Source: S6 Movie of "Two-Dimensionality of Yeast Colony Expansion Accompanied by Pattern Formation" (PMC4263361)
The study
The authors grow budding yeast (Saccharomyces cerevisiae, haploid Σ1278b strains) on agar plates. They compare the size, shape and surface of colonies of cells with a working FLO11 gene, which encodes a surface adhesin, and of otherwise isogenic cells lacking it (flo11Δ). They also grow the two cell types mixed in one colony.

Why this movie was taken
It belongs to the mixed-colony experiments. Unlabelled FLO11 cells and mCherry-labelled flo11Δ cells were placed together on YPGal medium with 0.6% agar and 1.0% galactose. Red is mCherry, made from the galactose-driven GAL1 promoter, so it marks flo11Δ cells; FLO11 cells carry no label, and so both they and empty agar should look dark. Single panel; the frames seen show only red fluorescence. The movie covers about the first 30 h of expansion; no clock is seen and the frame interval is not given. The mixing ratio for this movie and the part of the colony filmed are not stated. Scale bar appears to read 500 µm.

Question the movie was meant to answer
How does the area occupied by the labelled cells change over time as the mixed colony grows?

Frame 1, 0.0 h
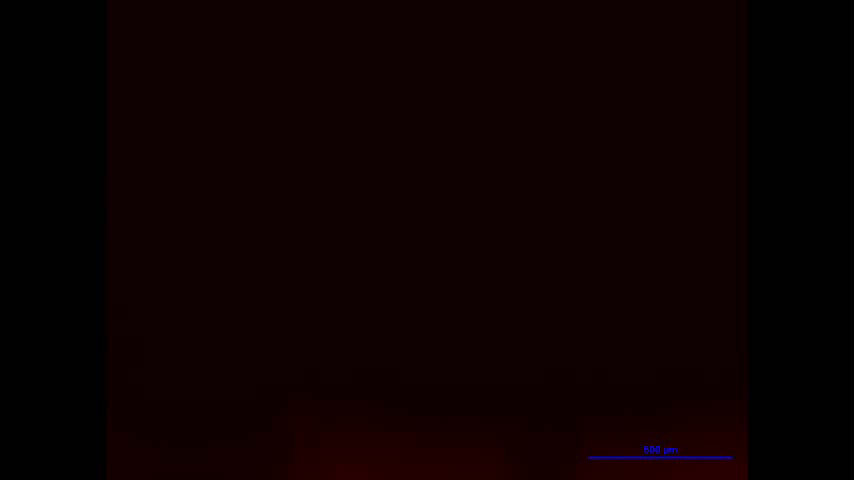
The system is a mixed colony of two budding yeast types that differ in one surface protein. FLO11 cells carry Flo11, a cell-wall glycoprotein known from other work to bind cells to each other and to surfaces; flo11Δ cells lack it and should hold together less tightly. Both feed on nutrients diffusing through the agar. As cells bud, they push their neighbours outward, so a colony widens mainly through growth near its rim, and cells positioned there have the best access to fresh ground. Adhesion could therefore affect which type reaches and keeps the front. Galactose in the medium induces the GAL1 promoter, so mCherry reports where flo11Δ cells are, weighted by their number, depth and expression level. The experiment asks how their territory changes as the colony expands.

At the start, flo11Δ cells give only a weak, diffuse mCherry signal along one margin of the field, strongest in two broad patches with a dimmer stretch between. This is probably the edge of the young colony, still thin or not yet fully induced. The dimmer stretch could hold FLO11 cells or simply few cells. The dark expanse beyond is probably uncolonised agar, although unlabelled FLO11 cells there would be invisible.

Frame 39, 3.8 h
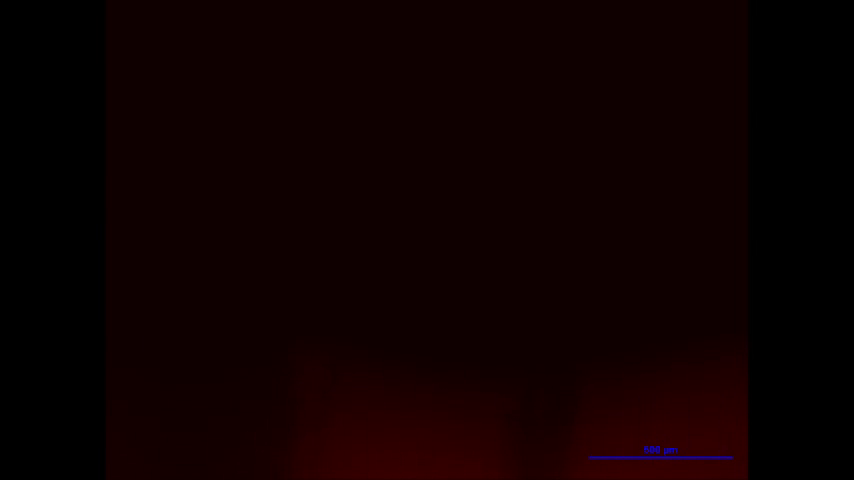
The flo11Δ cells are taking new ground as two neighbouring sectors. Their mCherry front advances steadily, with no obvious pause or burst, by roughly 160-230 µm in 3.8 h. Some of that may be thin, already occupied margin becoming bright enough to see. Budding behind the rim probably pushes cells outward, and the signal also strengthens behind the front, as expected if the layer thickens, mCherry accumulates, or both.

The dim stretch between the patches persists and lengthens outward with them, its sides now clearer. A weak strand of mCherry already runs along it between two narrower dark lanes. That makes lineage sectors likelier than a patch of uninduced cells: each cell's descendants stay roughly in line behind the advancing rim, so the two types mix little sideways. FLO11 cells probably fill the dark lanes beside a minor flo11Δ lineage, but a sparsely populated indentation would also look dark, and the flo11Δ front does lag on both sides of it. So far neither sector has visibly closed over the gap.

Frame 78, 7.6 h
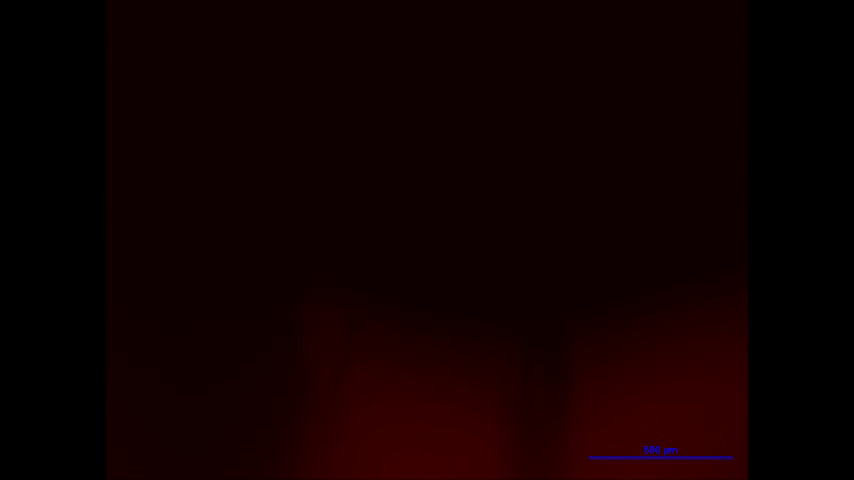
The flo11Δ cells keep expanding at about the earlier pace: their visible front gains roughly another 200 µm in 3.8 h, without a clear pause. Signal continues to build behind it, so the layer is probably still thickening while GAL1-driven mCherry accumulates. The thin, recently colonised margin stays faint.

The gap's internal structure lengthens outward with the front: the weak strand of mCherry and the two dark lanes beside it have kept their order as new ground was settled. This supports lineage sectoring and suggests that the gap is occupied, probably by FLO11 cells on either side of a minor flo11Δ lineage, though signal scattered from the bright sectors may contribute. A similar fine dark streak sets off a dim strip along the outer flank of one sector. The gap's width changes little, so neither type is clearly displacing the other sideways. The visible front still dips toward the gap, but because FLO11 cells are unlabelled, their true front there cannot be judged.

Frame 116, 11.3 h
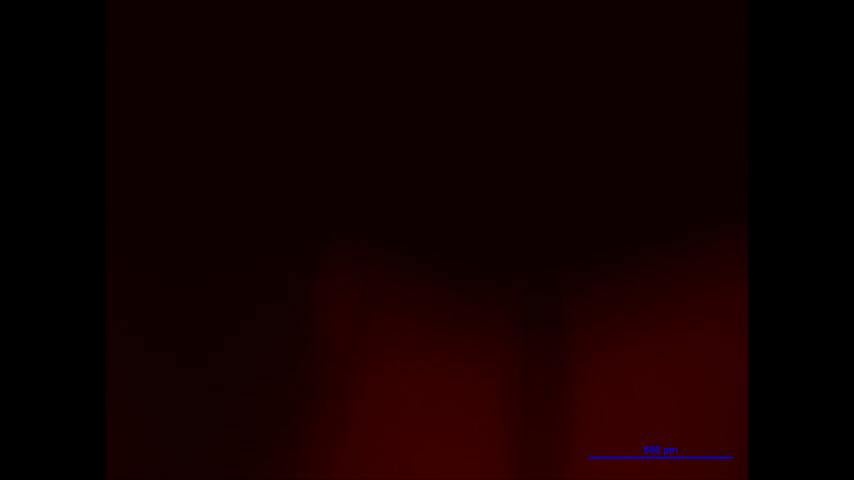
The flo11Δ cells keep moving outward without a visible pause, their detectable front gaining about 150–190 µm, similar to or slightly less than before. Behind it mCherry strengthens and its bright zone reaches farther out, so recently settled ground is probably filling with more cell layers while reporter accumulates.

The change within the gap is subtle: its outer end now looks almost evenly dark, and the weak mCherry strand no longer shows clearly near the front. If that strand was a minor flo11Δ lineage, its descendants may be losing their place at the rim, leaving ground to neighbouring FLO11 cells. In other colonies, narrow lineages are often lost this way by chance; here, low signal in a thin margin could look the same. The gap stays open, so the flanking flo11Δ sectors have not merged.

The outer flank of one sector slants slightly toward the gap, so flo11Δ cells advance there without clearly spreading sideways.

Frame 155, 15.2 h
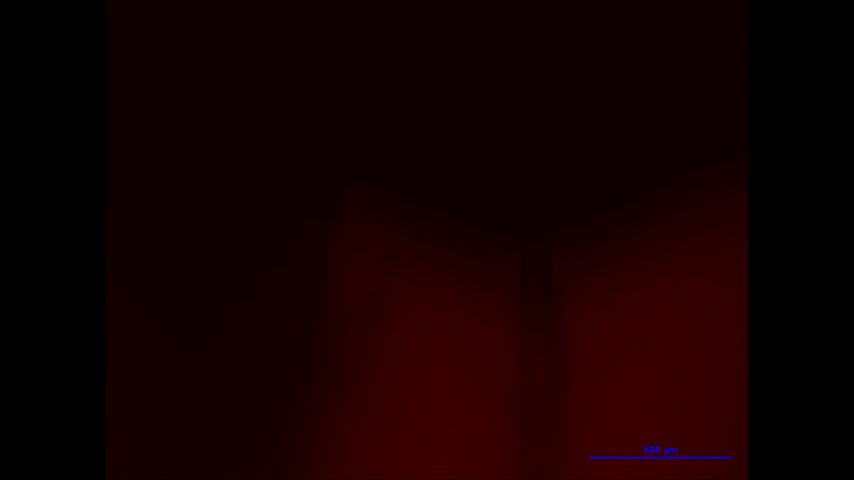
The flo11Δ cells keep expanding steadily, but slightly unevenly along their front. Their detectable edge gains roughly 190-210 µm at the outer parts of the two sectors and about 155-180 µm beside the gap, so the notch between them slowly deepens.

The gap also tapers toward the rim, to about 100 µm from roughly 150 µm, mainly because one sector's border now bends inward. Cells on a front that slopes into a notch are pushed partly sideways, so flo11Δ cells may be starting to squeeze out the lineage there. If FLO11 cells fill the gap, local crowding or slower advance could explain this; their own front remains invisible. The sectors have not merged, and the weak mCherry strand still shows only farther back, which strengthens the idea that it lost the rim.

On the opposite flank, the flo11Δ border again slants inward with growth. Unlabelled FLO11 cells may be gaining rim there, so the gap alone does not show which type is winning.

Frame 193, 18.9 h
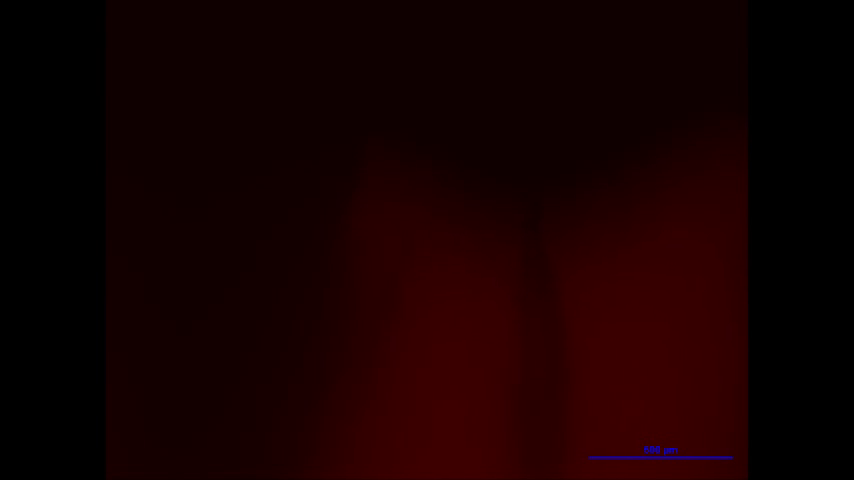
The flo11Δ cells keep expanding at an almost unchanged pace: their detectable edge gains about 175-205 µm across the outer parts of the sectors and about 150-185 µm beside the gap, so the notch still deepens slightly. The strongly labelled zone follows it outward, while mCherry farther back changes little. Older regions may be nearing a steady cell depth and reporter level, with growth concentrated toward the rim.

The gap narrows further, to roughly 60-70 µm near the front, again mainly through the border that bends inward. This gradual taper supports the idea that flo11Δ cells are converging on the notch and squeezing a slower or crowded lineage, probably FLO11. It remains open at the rim.

Meanwhile the opposite flank's leading corner moves about 75 µm toward the gap as it advances. Unlabelled FLO11 cells may be gaining rim there, although a tilted local growth direction could produce the same slant. flo11Δ area is rising, but its share of the rim may not be.

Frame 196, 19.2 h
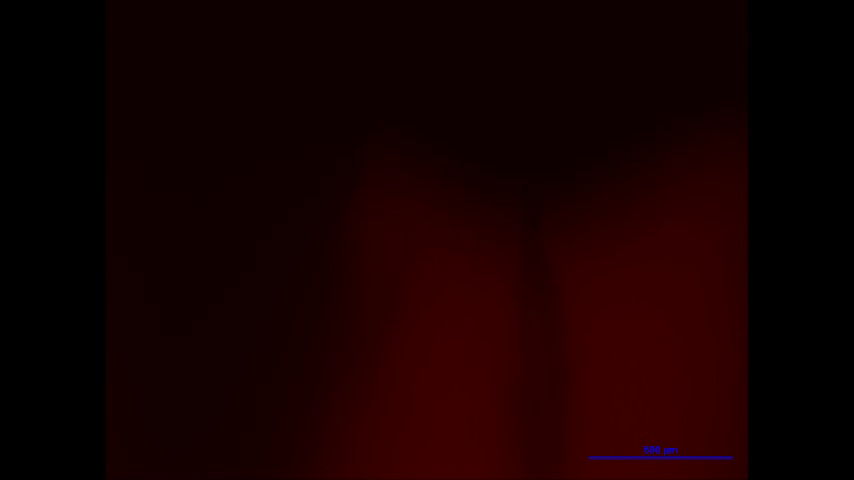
The mixed colony shows no clear change over these roughly 20 minutes, which is only a fraction of a budding cycle for yeast growing on galactose (typically a few hours). At the earlier pace of about 45-50 µm per hour, the flo11Δ front should gain only about 15 µm. Any advance here is about that small and hard to separate from the faint, graded margin.

The dark lane between the two flo11Δ sectors stays open at the rim and still tapers to about 60 µm, with the same inward-bending border. The lack of any abrupt closure or slippage fits a lane that narrows slowly as cells divide and push, rather than one sector suddenly sliding over its neighbour. The interval is too short to show whether the lineage in the lane, probably FLO11, is still losing rim, or whether the opposite flank is still slanting inward.

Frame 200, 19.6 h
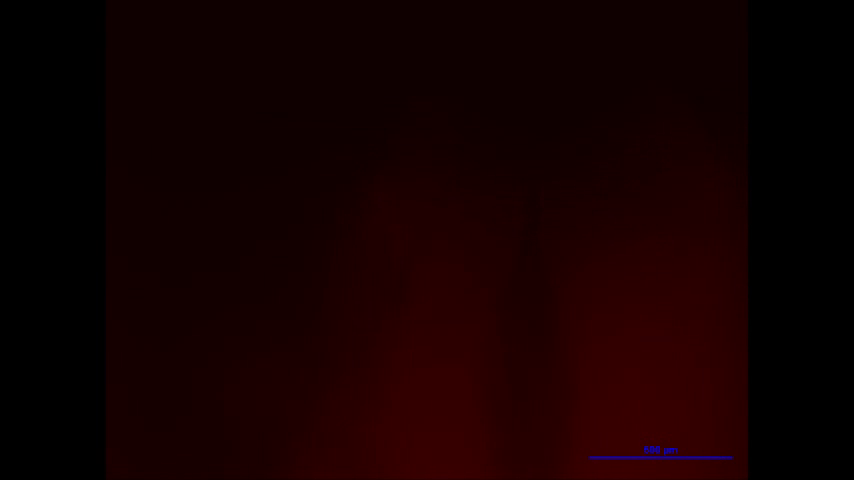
The flo11Δ cells probably keep dividing and pushing outward at their slow, steady pace, but this interval cannot show it. Within about 20 minutes their mCherry weakens across the outer parts of both sectors in two sudden steps a few minutes apart, and the strongly labelled zone seems to draw back by a few hundred µm while faint haze spreads beyond much of the old front. Cells packed in a colony do not retreat, and at roughly 45-50 µm per hour growth could move the rim only about 20 µm. Falling GAL1 activity is also unlikely, because mCherry is a stable protein that would persist for hours. A change of focal plane is the likeliest cause: signal falls most near the rim and little in the older, thicker parts of the sectors.

The FLO11-type lane now looks broader farther back, yet still pinches toward the rim. Cells in that older region could not rearrange so quickly, so its widening is not evidence that FLO11 cells have regained territory. In the same steps the outer flanks of both sectors appear to draw in near the rim by some 80-140 µm; that too is probably optical, not flo11Δ cells losing rim. The two flo11Δ sectors remain distinct, but whether they have begun to meet at the rim cannot be judged.

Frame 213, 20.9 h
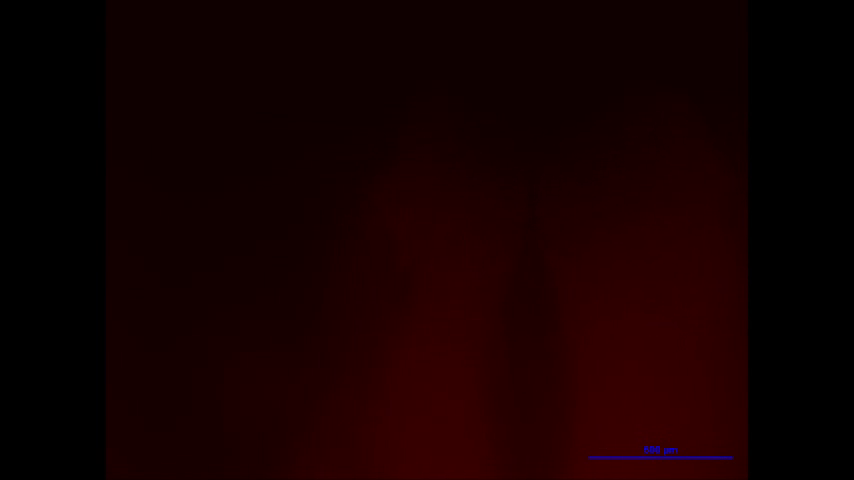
The flo11Δ cells are still expanding at about their earlier pace. Their blurred mCherry gradient moves outward by roughly 30-90 µm along most of the front in 1.3 h, against about 60 µm expected at 45-50 µm per hour. The shift is gradual, as expected if budding near the rim adds cells while mCherry builds up behind it, though slight refocusing could contribute. This steady gain supports the earlier reading that the sudden retreat was optical, not a loss of cells or GAL1 activity.

The lane between the sectors, probably FLO11 cells, lengthens outward by roughly 40-70 µm as an ever finer dark thread, now perhaps 30-40 µm wide near its tip. Farther back its width and position barely change. New territory is therefore being set at the rim, while older cells stay roughly where they were left. The flo11Δ sectors seem to be still converging, but blur hides whether any lane cells keep a place at the front.

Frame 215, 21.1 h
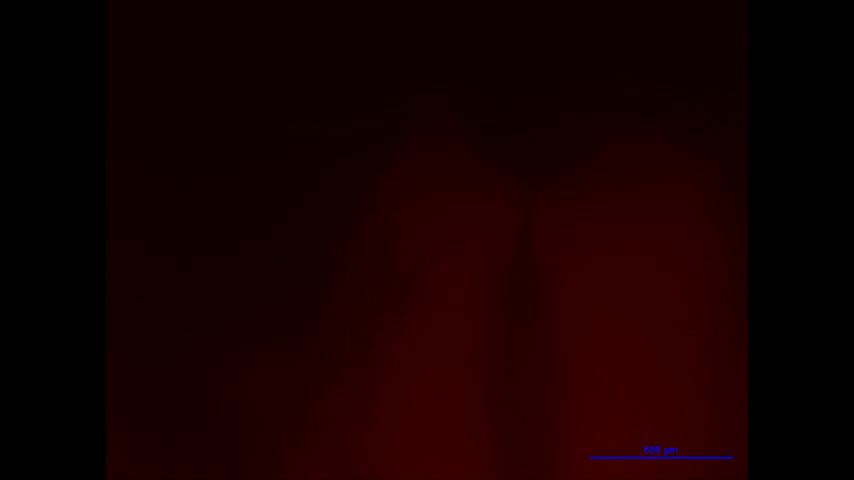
The flo11Δ cells cannot have grown enough in these roughly 15 minutes to explain the change; at 45-50 µm per hour, their front should gain only some 10 µm. Instead, the strongly labelled zone reaches about 100-200 µm farther out in both sectors in a single step, while faint haze draws in beyond one of them, as expected when focus partly returns. That recovery supports the earlier reading that mCherry and its cells were never lost.

With the rim clearer, the flo11Δ sectors again flank a notch, and the lane between them, probably FLO11 cells, narrows to a thread about 30 µm wide. Weak mCherry seems to bridge its tip, so the sectors may be about to meet and cut the lane off from fresh agar, although scattered light could fill so fine a gap. The thread now ends slightly farther back than at 20.9 h, so the lengthening read then was probably unreliable, distorted by blur.

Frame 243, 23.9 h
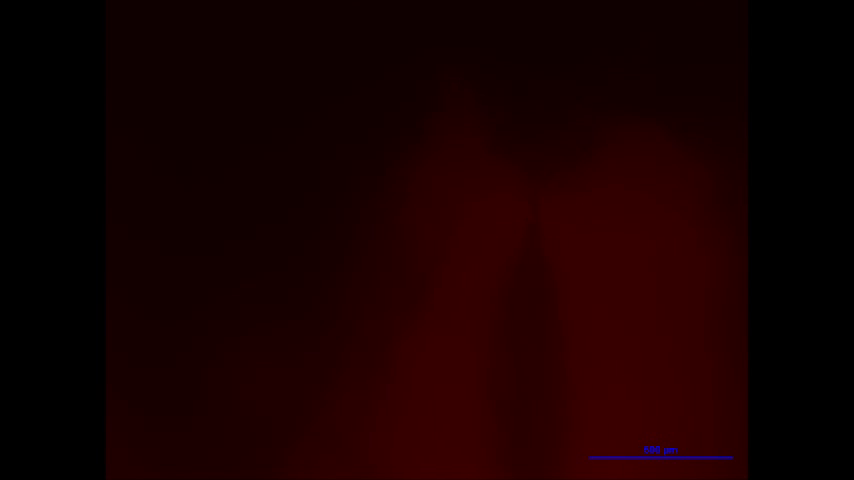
The two flo11Δ sectors have almost pinched off the lane between them, probably by growing sideways into the notch as well as outward. Its thread is now only about 20-30 µm wide, with weak mCherry still bridging the tip. That tip barely advances in 2.8 h, as expected if the lane's cells, probably FLO11, are losing contact with fresh agar. Scattered light could still hide a few surviving at the rim.

The flo11Δ front otherwise keeps roughly its earlier pace: one peak gains about 150-195 µm and the other some 60-165 µm depending on the signal level followed, against about 130 µm expected. Weak mCherry also moves outward within the notch by more than 100 µm, although the sharp floor of the notch stays put. The notch is therefore probably not bare agar; it may hold thin flo11Δ growth, or unlabelled FLO11 cells lit by scattered light. A small refocusing late in the interval adds a little to these gains.

One peak narrows and shifts roughly 70-160 µm toward the notch, continuing the opposite flank's inward slant. flo11Δ cells may therefore be losing rim there even as they close the lane.

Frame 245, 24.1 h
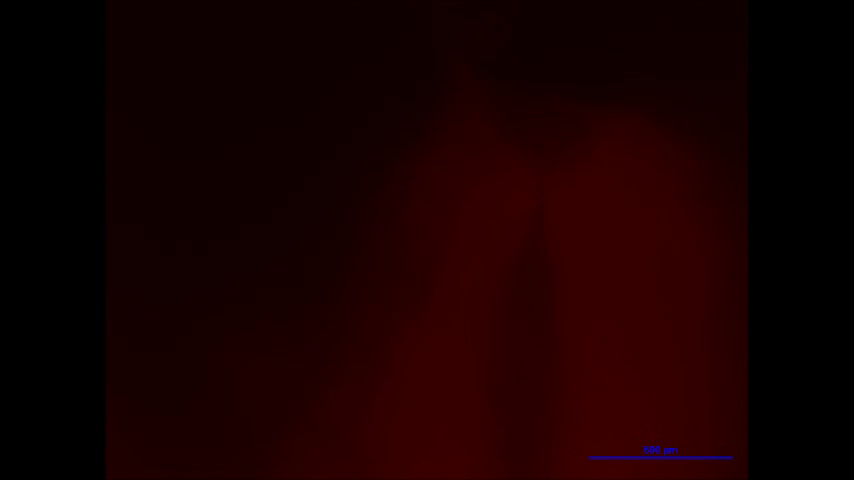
The flo11Δ cells can have added only about 10 µm of colony in these roughly 15 minutes, yet the strongly labelled zone steps about 100-135 µm farther out along much of the front. Cells and mCherry cannot accumulate that fast, so this is probably another shift toward better focus at the rim, with the reporter already there.

The sharper view shows that labelled signal continues beyond the bright sectors. A faint, textured sheet of mCherry fills the notch from peak to peak and ends in a fairly distinct edge, and a weak plume extends outward beyond one peak. These are probably thin flo11Δ growth near the true rim, although unlabelled FLO11 cells lit by scattered light could look similar. The notch is then a thinner or mixed part of the colony rather than open agar.

The lane, probably FLO11 cells, can be followed as a faint thread some 40-50 µm farther toward the rim, to the floor of the notch. mCherry also strengthens on both sides of the thread and around its tip, so the flo11Δ sectors seem to touch, or nearly touch, there. Whether a few lane cells still hold rim remains unresolved.

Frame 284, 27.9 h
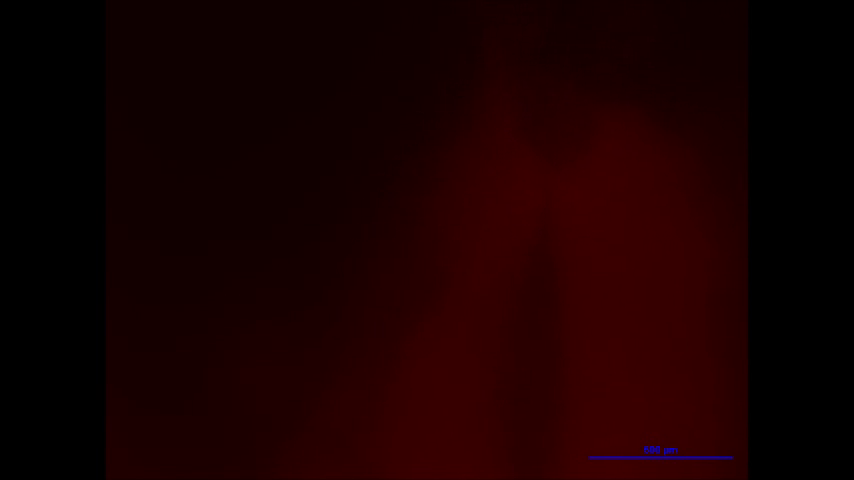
The two flo11Δ sectors have probably joined behind the notch, cutting the lane off from the rim. mCherry gradually fills the last thread, so the lane's visible tip now lies roughly 60 µm farther back, with signal bridging it, and the lane also narrows behind the tip, for example from about 190 to 155 µm. The lane's cells, probably FLO11, need not have died or retreated; flo11Δ cells may have squeezed or overgrown them, although scattered light could hide a residual thread.

The sector with the slanting outer flank is still advancing, but obliquely. Its peak gains about 125-165 µm outward, not far below the earlier pace, and moves some 80-180 µm toward the notch, while parts of its outer flank and lane border follow by about 25-60 µm. The other sector's outer flank does not draw in, so simple stage drift is unlikely. Unlabelled FLO11 cells may be pushing or covering the slanting flank. This corrects the 20.9 h note that older cells stay put.

The other sector's strongly labelled front gains only about 20-50 µm, so expansion there has probably slowed. Weak mCherry, however, spreads through the notch and in streaks from the peaks to the edge of the field. Labelled area in view is rising more slowly, partly because growth is leaving the field.

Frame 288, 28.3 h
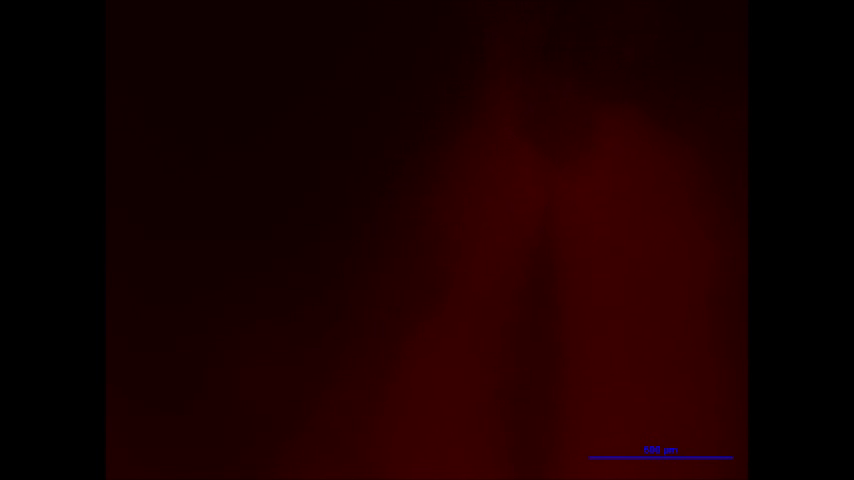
The mixed colony shows no clear change over these roughly 25 minutes: both flo11Δ peaks, the floor of the notch and the slanting outer flank nearly hold their places. Even at the earlier pace the front should gain only about 20 µm, too little to measure in this graded margin, so the interval cannot show whether expansion has really slowed in either sector.

mCherry still bridges the lane's tip, so its cells, probably FLO11, remain largely or wholly cut off from the rim. A very faint dark line can still be made out within the bridge, though, so a few lane cells may persist between or beneath the flo11Δ cells; the joining is probable rather than proven.

Weak, textured mCherry still extends outward from the peaks and fills the notch. If thin flo11Δ growth rather than scattered light causes it, their true edge lies ahead of the bright zone and partly outside the field, and the slower rise in area suggested at 27.9 h is less secure.

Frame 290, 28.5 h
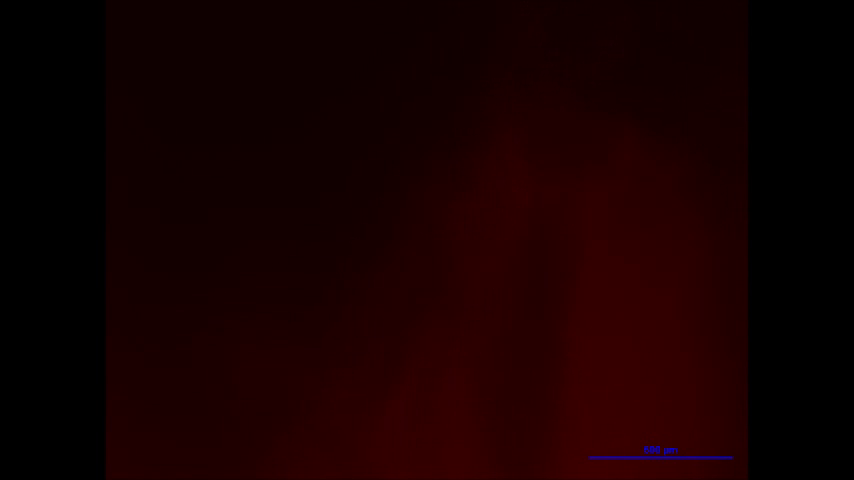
The flo11Δ cells have probably kept their ground and gone on budding slowly, because nothing they do in about 15 minutes could produce this change. In one step mCherry dims across both sectors, and the strongly labelled zone draws back several hundred µm, farther in the sector with the slanting flank. Faint haze meanwhile evens out the notch. Growth at the earlier pace would move the rim only about 10 µm, and stable mCherry would not vanish so fast. As at 19.6 h, focus has probably slipped. The uneven dimming suggests the two sectors differ in height or tilt, which would fit a thick, uneven colony surface, though this cannot be tested here.

In the same step both peaks fall back by about 140-250 µm and the slanting flank appears some 140 µm nearer the notch near the rim. Neither is evidence that FLO11 cells have displaced flo11Δ cells. The lane, probably FLO11 cells, looks broader and softer, but its cells have not regained territory either. Weak mCherry still crosses beyond its tip, so the sectors may remain joined, though blur could now create that bridge. Labelled area read from this brightness would fall even though no cells have been lost.

